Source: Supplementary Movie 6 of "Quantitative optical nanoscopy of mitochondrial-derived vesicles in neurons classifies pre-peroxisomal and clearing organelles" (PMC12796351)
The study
The authors use live and fixed STED super-resolution microscopy in cultured primary rat hippocampal neurons (5 to 10 days in vitro) to measure the size, shape, content and behaviour of mitochondria and of small structures related to them, which conventional microscopy does not resolve well.

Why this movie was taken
It is one of the two-colour live recordings made to look at mitochondria together with the endoplasmic reticulum (ER). No drug treatment is mentioned for it. Magenta is the mitochondrial outer membrane (Halo tag fused to the OMP25 localization peptide, Halo-OMM); cyan is the ER (SNAP-Sec61β). Both tags are labelled with cell-permeable dyes. There are three panels of the same field: left, merge; middle, ER only; right, mitochondria only. A white arrow in the right panel marks the place the authors want watched. 10 time points, 30 s apart; the printed clock (min:s) runs from 00:00 to 04:30. Scale bar 0.5 µm.

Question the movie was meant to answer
How do the shape and position of mitochondria change over a few minutes, and how is the ER arranged relative to them?

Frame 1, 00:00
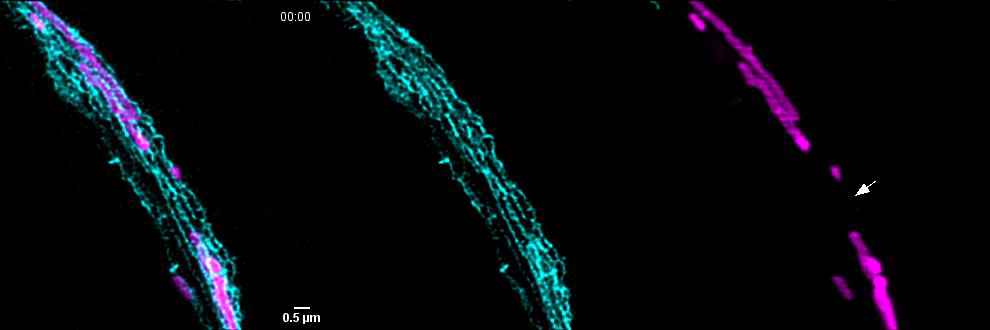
This is a stretch of neurite from a young hippocampal neuron. At roughly 2 µm wide and packed with ER, it is probably a dendrite, though no marker here confirms that. Sec61β outlines the ER as a continuous membrane network that stores calcium and makes lipids. The OMP25-anchored tag outlines the mitochondria, which supply ATP and buffer calcium. From other work, motors carry mitochondria along microtubules, Drp1 divides them, often where ER tubules wrap them, and mitofusins fuse them. Contacts with the ER also pass lipids and calcium. The recording asks how far mitochondria move or reshape within minutes inside this ER scaffold.

At the start, the ER runs mostly lengthwise as fine, cross-linked tubules, with a denser meshwork where the neurite is broader and short spurs at one edge, perhaps entering filopodia. Long mitochondria, partly side by side, lie among the tubules and end in a bright, blunt tip. Another elongated mitochondrion lies further along, with a short, dimmer one beside it. The ER crosses the gap between them unbroken, but the outer-membrane label there shows only one isolated body, about 0.4 µm long, against an ER tubule. It could be a fission product, a vesicle derived from mitochondria or a very small mitochondrion; one frame cannot tell. The marked site just beyond it holds no detectable mitochondrial membrane yet.

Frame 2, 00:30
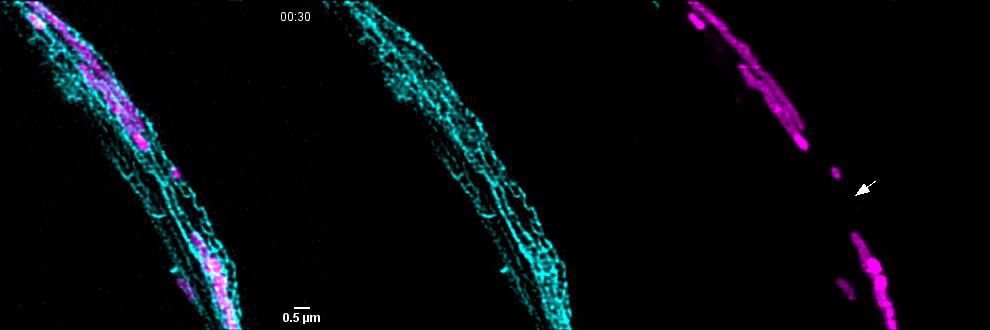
The ER is remodelling far faster than the mitochondria. Within 30 s its tubules have rearranged between and beside the mitochondria. One edge spur has gone, and fine parallel tubules joined by a curved link now occupy that side of the neurite, while the other spur further along persists. In other cells, ER tubules are pulled out by motors or growing microtubule tips, fused into junctions by atlastin and retracted again. That probably happens here too, although 30 s sampling cannot follow individual tubules, and a small focus shift could hide some of them.

The long mitochondria and their blunt tip hold position, so they are probably docked or simply not engaged by motors. The small isolated body also stays put with ER still against it, which argues against fast transport during this interval but leaves its origin open. The short, dim mitochondrion bends slightly. The marked site still holds no detectable outer membrane.

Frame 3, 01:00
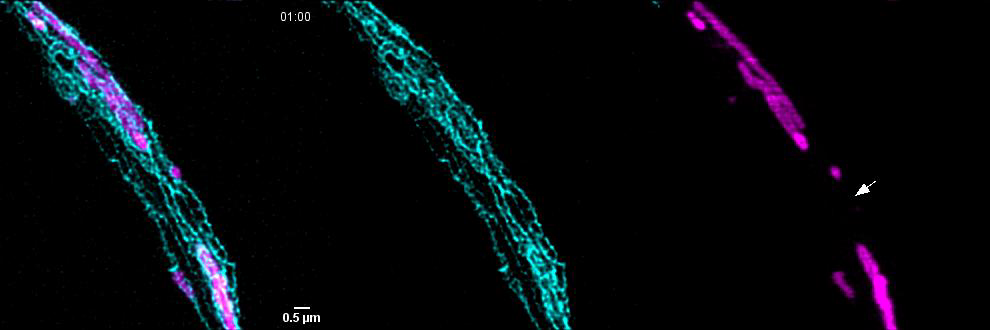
The mitochondria now change shape as well, though only locally. The elongated mitochondrion beyond the marked site draws back its tapered leading tip by roughly 0.4 µm, and its beaded outline evens out into a thicker, smoother rod with ER closely flanking the end. The tip may have been membrane pulled out by a motor and then released, with tension drawing it back, although at nearly 0.3 µm wide it was more a tapered end than a fine tubule. No fragment is left in its place, so there is no sign of fission. The short, dim mitochondrion extends slightly the other way, up to the persistent ER spur, so the two are not simply drifting together. In the long pair, the narrow gap beside one free end stays open, as it has been from the start, which fits two separate mitochondria lying side by side.

The isolated body looks rounder but keeps its place against the ER, even as the surrounding tubules rearrange into new junctions and the curved link disappears. This persistence fits tethering, though proximity alone cannot prove it. A small outer-membrane speck beside the long pair is now plain, where there was only a trace before; it could be a tiny mitochondrial fragment or vesicle drifting into focus. The marked site remains without clear signal.

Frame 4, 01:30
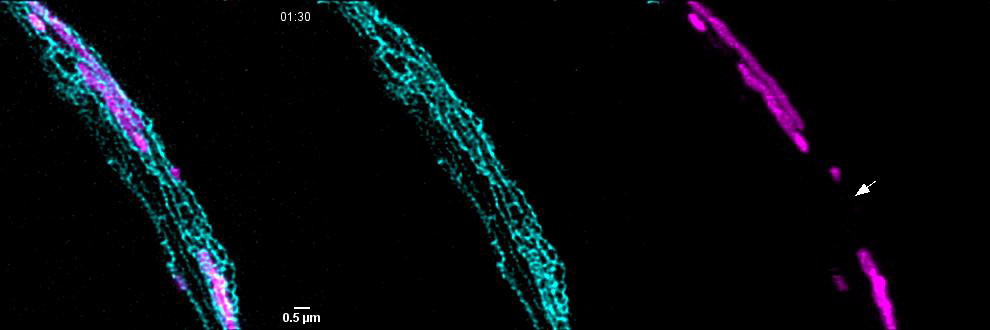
The elongated mitochondrion keeps drawing back its near end, but slowly, by another 0.15–0.2 µm, while the other large mitochondria stay in place and the ER keeps reorganising around them. The withdrawal begun in the previous interval is therefore tailing off rather than reversing, as expected if tension is relaxing. Between the isolated body and this mitochondrion, the ER gains cross-links and small closed loops where parallel tubules dominated before. This probably reflects new tubule junctions, although some tubules could simply have entered the focal plane. Further back, an ER-free gap ringed by tubules persists, stretching lengthwise; it may hold an unlabelled organelle such as an endosome or lysosome.

In the long pair, the narrow gap beside the free end partly fills, with hardly any change in the spacing of the two strands, so this is at most slight flexing and not the start of separation or division. The short mitochondrion fades and loses nearly half its visible length as the ER spur beside it becomes less distinct. Both may have tilted out of focus, so true shortening is uncertain.

The isolated body dims slightly but stays against the ER, making sustained tethering or confinement more plausible. The small speck has faded again, and the marked site still shows no definite outer membrane.

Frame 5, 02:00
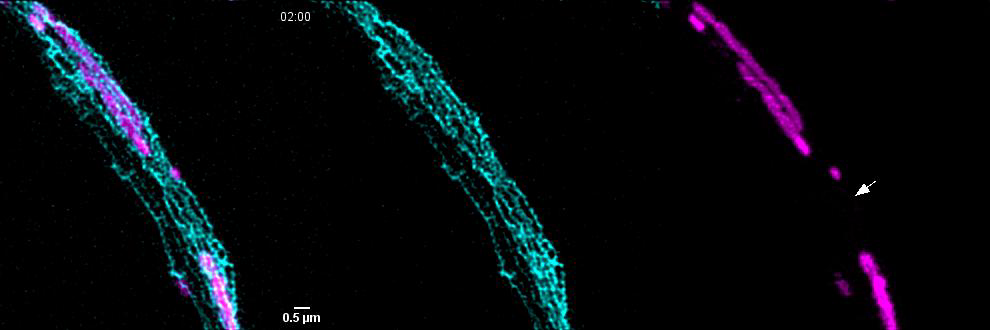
The ER now gathers tightly beside the isolated body. Separate tubules there have drawn into a dense mesh that narrows to a node, and beyond it a few long tubules fan out toward the elongated mitochondrion, replacing several of the loops and cross-links seen 30 s ago. Tubule sliding, junction movement or bundling along microtubules could do this, though microtubules are unlabelled. Further back, the ER-free gap narrows and elongates, so whatever it encloses is probably deformable or moving.

The isolated body brightens slightly without a clear change in size and holds its place while the ER beside it is rebuilt, so any tether must tolerate remodelling. The elongated mitochondrion's near end blunts and recedes by only about 0.1 µm, bringing its total withdrawal since 00:30 to roughly 0.65 µm without shedding a visible fragment. The short mitochondrion stays short, at about 0.6 µm, but a faint separate patch of label reappears at its end as the ER spur beside it sharpens. That makes a focus effect more likely than true shortening. The marked site still shows no clear outer membrane.

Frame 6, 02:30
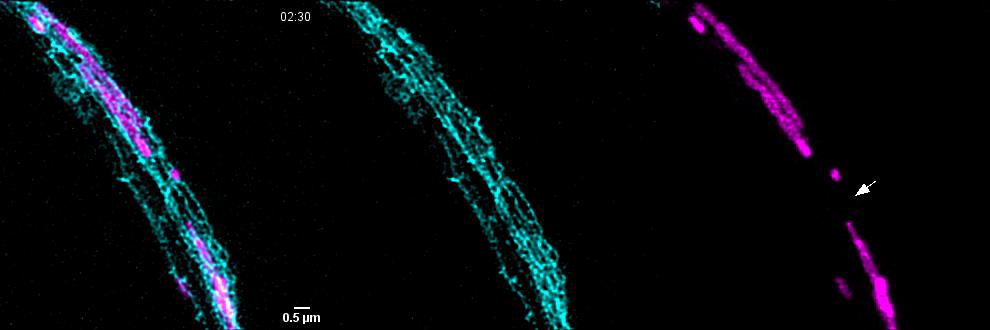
The elongated mitochondrion now sends a thin tubule back toward the marked site. Its tip advances about 1.1 µm in 30 s, averaging roughly 0.04 µm/s, and a small bead sits at the leading end. The previously thick, blunt end narrows into a tapered neck while the bulk of the organelle stays behind, so it is stretching rather than travelling as a whole. The new tubule appears under 0.2 µm wide, clearly finer than the end withdrawn by 01:00, so the two need not share a mechanism. In COS-7 cells, the kinesin KIF5B pulls out such dynamic tubules along microtubules, mostly at ER contact sites where Miro1 gathers (PMC7478960). Here a motor is probable, but attachment to a moving ER tubule is also possible.

The tubule runs among lengthwise ER strands, which may share its microtubule tracks. Beside the isolated body, the dense ER mesh opens into separate tubules and a long loop, yet the body stays in place with ER against it. The new tip remains about 1.3–1.5 µm from that body and short of the marked site, so neither contact nor fusion has occurred. The long pair holds position, although one of its mitochondria now shows a slim waist near its far end, perhaps a constriction or two abutting ends.

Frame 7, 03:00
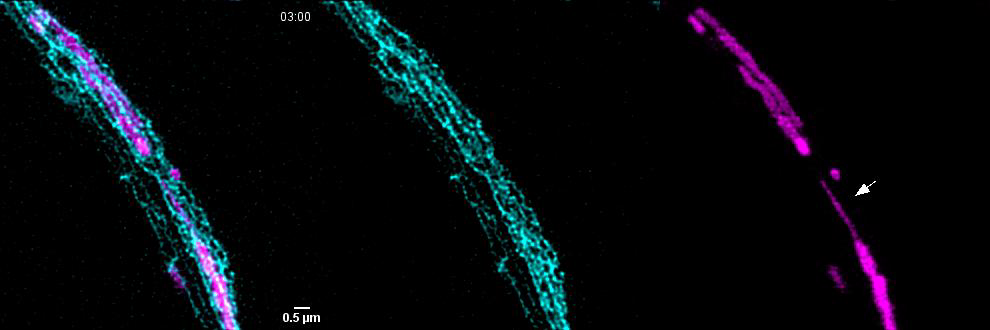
The elongated mitochondrion has extended its thin tubule through the marked site. The tip advances another 1.5 µm, about 0.05 µm/s, in the same direction and slightly faster than before, and the tubule is now roughly 2 µm long. The thick part of the organelle follows, refilling about 1 µm of the tapered neck that had slimmed during the first stretch, so membrane and probably contents are moving toward the extension while the tubule itself stays under 0.2 µm wide. Sustained, straight growth favours motor pulling along a microtubule over random flexing, though neither is labelled.

The tubule runs closely beside a lengthwise ER strand that continues past its tip toward the blunt end of the long pair. The two may share a track, or the tip may be attached to the ER. Nearby, the long ER loop gives way to short cross-links.

The tip stops alongside the isolated body, with a gap of about 0.3 µm, and about 1 µm short of the long pair. No fusion is visible. The body stays put, so it did not come off this tubule: it was there first.

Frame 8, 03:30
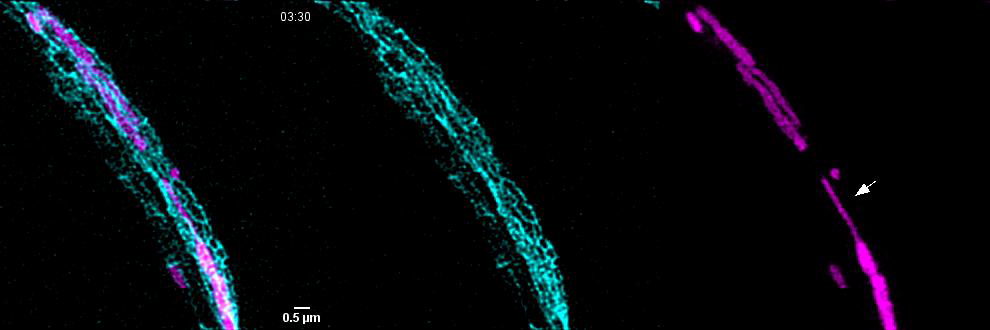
The elongated mitochondrion stops extending but keeps its tubule. The tip stays within about 0.1 µm of its 03:00 position, still short of the isolated body and the long pair, so the growth came as a burst of about a minute followed by a pause. The tubule has not recoiled, so something probably still holds its tip: a stalled motor, a cytoskeletal anchor or the ER. Outer-membrane label strengthens along the tubule, especially toward its tip, while its width and the front of the thick part hardly change. Membrane may be filling the tubule, but the neighbouring short mitochondrion brightens too while the long pair dims, so a tilt in focus could explain much of it.

The ER beside the tubule becomes a stronger, more continuous strand, probably by bundling or sliding of tubules. This close alignment fits a shared track or attachment but shows neither.

The long pair holds position. Its outer membrane now appears as two clear parallel strands about 0.3 µm apart, with ER signal between them. Two neighbouring mitochondria would look like this, but so would the opposite walls of a single one in a thin optical section, so the strands alone do not settle it. The pair's formerly bright end dims without visible shedding. The isolated body stays put, slightly dimmer.

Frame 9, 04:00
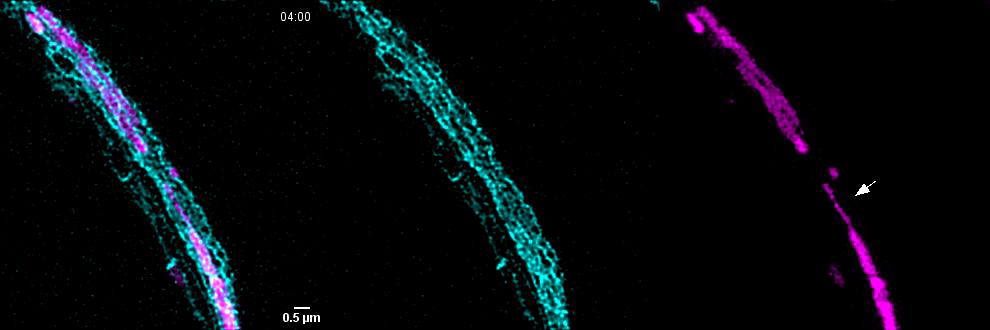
The elongated mitochondrion now moves its bulk forward while its tip slips back slightly. The thick part advances about 0.3 µm into the tubule and becomes slimmer at its front, while the tip retreats about 0.2 µm, so the thin stretch shortens from both ends, by roughly a quarter in all. The tip is therefore still largely held, and the body's advance argues against simple recoil. Membrane tension or motors could bring the body along a tubule whose tip is anchored, but movements this small over one interval do not establish such an inchworm cycle.

The remaining tubule is thinner and beaded. One spot about 0.6 µm behind its tip falls to less than half the label on either side, and the brightest bead lies next to it on the parent side. That could be membrane thinning under tension, an early constriction or weak signal; no detached fragment shows that fission has occurred.

The bundled ER strand beside the tubule loosens into a cross-linked mesh, yet the tubule persists. Holding the tip therefore does not require that tight bundle, although a local ER contact remains possible. The isolated body keeps its place, unfused, though it is getting dimmer. The long pair also holds position, but its two strands are less distinct than at 03:30. The small speck beside it is visible again in its 01:00 position, so it probably lingers there and passes in and out of focus.

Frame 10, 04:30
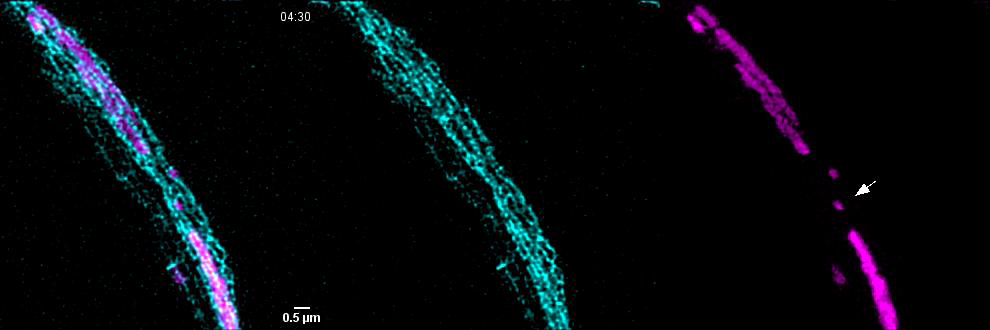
The elongated mitochondrion has probably divided its thin tubule, leaving a tiny piece of outer membrane at the marked site. The continuous extension is replaced by a compact body about 0.2–0.3 µm across, separated by roughly 0.8 µm from the now blunt parent. The body lies on the tubule's former path, about 0.7–0.8 µm behind its old tip and within about 0.1 µm of the brightest bead seen there at 04:00. Membrane probably gathered at that bead, or the distal segment snapped back onto it. The body carries only about 40% of the label the thin tubule had 30 s ago, so most of the rest was probably drawn back into the parent: retraction and scission together, not either alone. In COS-7 cells, about a fifth of mitochondrial tubules break like this rather than retract fully; when pulling force is applied, the breaks need Drp1 and occur where ER tubules cross (PMC10998583).

Tension, Drp1 or both could have acted here, but a connecting thread too thin or out of focus remains possible. ER tubules run beside the body and form a small loop around it, which fits ER-associated fission without proving it. The older isolated body stays separate, now with about half its 02:30 label, probably through focus or shrinkage; a similar event could have made it before recording began. In the long pair, the slim waist near one far end has deepened to less than half the flanking label, a possible second constriction that cannot be followed further.

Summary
In this neurite, probably a dendrite, a continuous ER network surrounds mitochondria that mostly stay put. ER tubules rearrange between every pair of time points, while the long mitochondrial pair holds position and a small isolated body keeps its place against the ER. One elongated mitochondrion is far more active. It withdraws its near end by about 0.65 µm up to 02:00, mostly by 01:00, then extends a tubule through the marked site between 02:00 and 03:00, at about 0.04–0.05 µm/s on average, probably pulled by a motor. The tip holds through 03:30; at 04:00 the thick body has moved about 0.3 µm forward while the tip slips back about 0.2 µm. By 04:30 the tubule is gone. A body of 0.2–0.3 µm remains where a bead stood at 04:00, about 0.8 µm from the parent, whose blunt end lies near its 00:00 position. The body holds roughly 40% of the tubule's last label, so most of the tubule was probably retracted. The burst therefore brought little lasting advance but probably left a mitochondria-derived fragment. Scission itself falls between time points, and an unseen connecting thread remains possible.

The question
The movie answers partly. For shape and position, it is clear for one mitochondrion: most change is local stretching and retraction of one end, with little net movement (00:00, 01:00–02:00, 02:30–04:30). Its neighbours stay in place for four and a half minutes, although one of the pair develops a waist near its far end that is deepest at 04:30. Division at the marked site is probable, resting on 04:00 and 04:30 alone. For the ER, tubules flank the mitochondria throughout, run lengthwise beside the growing tubule (02:30–03:30) and loop around the final small body (04:30). The ER fills the neurite so densely, however, that closeness cannot establish contact, tethering or a role in division. One field without treatment cannot show how common this is.

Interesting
First, the tubule's remnant resembles the older isolated body, about 1 µm away. Repeated pulling and breaking could produce such small structures. In COS-7 cells, pulled mitochondrial tubules can shed fragments in this way, some of them outer-membrane vesicles without matrix (PMC10998583). Confidence is moderate for the new body and low for the older one. Imaging every 1–2 s with matrix, mtDNA and Drp1 markers, with and without dominant-negative Drp1, would test origin, content and mechanism.

Second, the isolated body barely moves while the ER beside it is rebuilt, although it loses about half its label after 02:30. Its immobility is clear; the anchor and the cause of dimming are not. It could be held by ER contacts, cytoskeleton or crowding. In dendrites, VAP stabilises mitochondria through actin (PMC10766606). Contact-site reporters, loss of PDZD8 or VAP, actin or microtubule disruption, and focal stacks could separate these.

Third, the tip stays largely held while the thick body advances (03:30–04:00) and a thin spot appears beside a bead; the final body sits at that bead. Tip anchoring may build the tension that thins the tubule. Confidence is moderate for the sequence and low for the cause. Labelled microtubules, Miro or TRAK loss, and acute kinesin inhibition would test it.

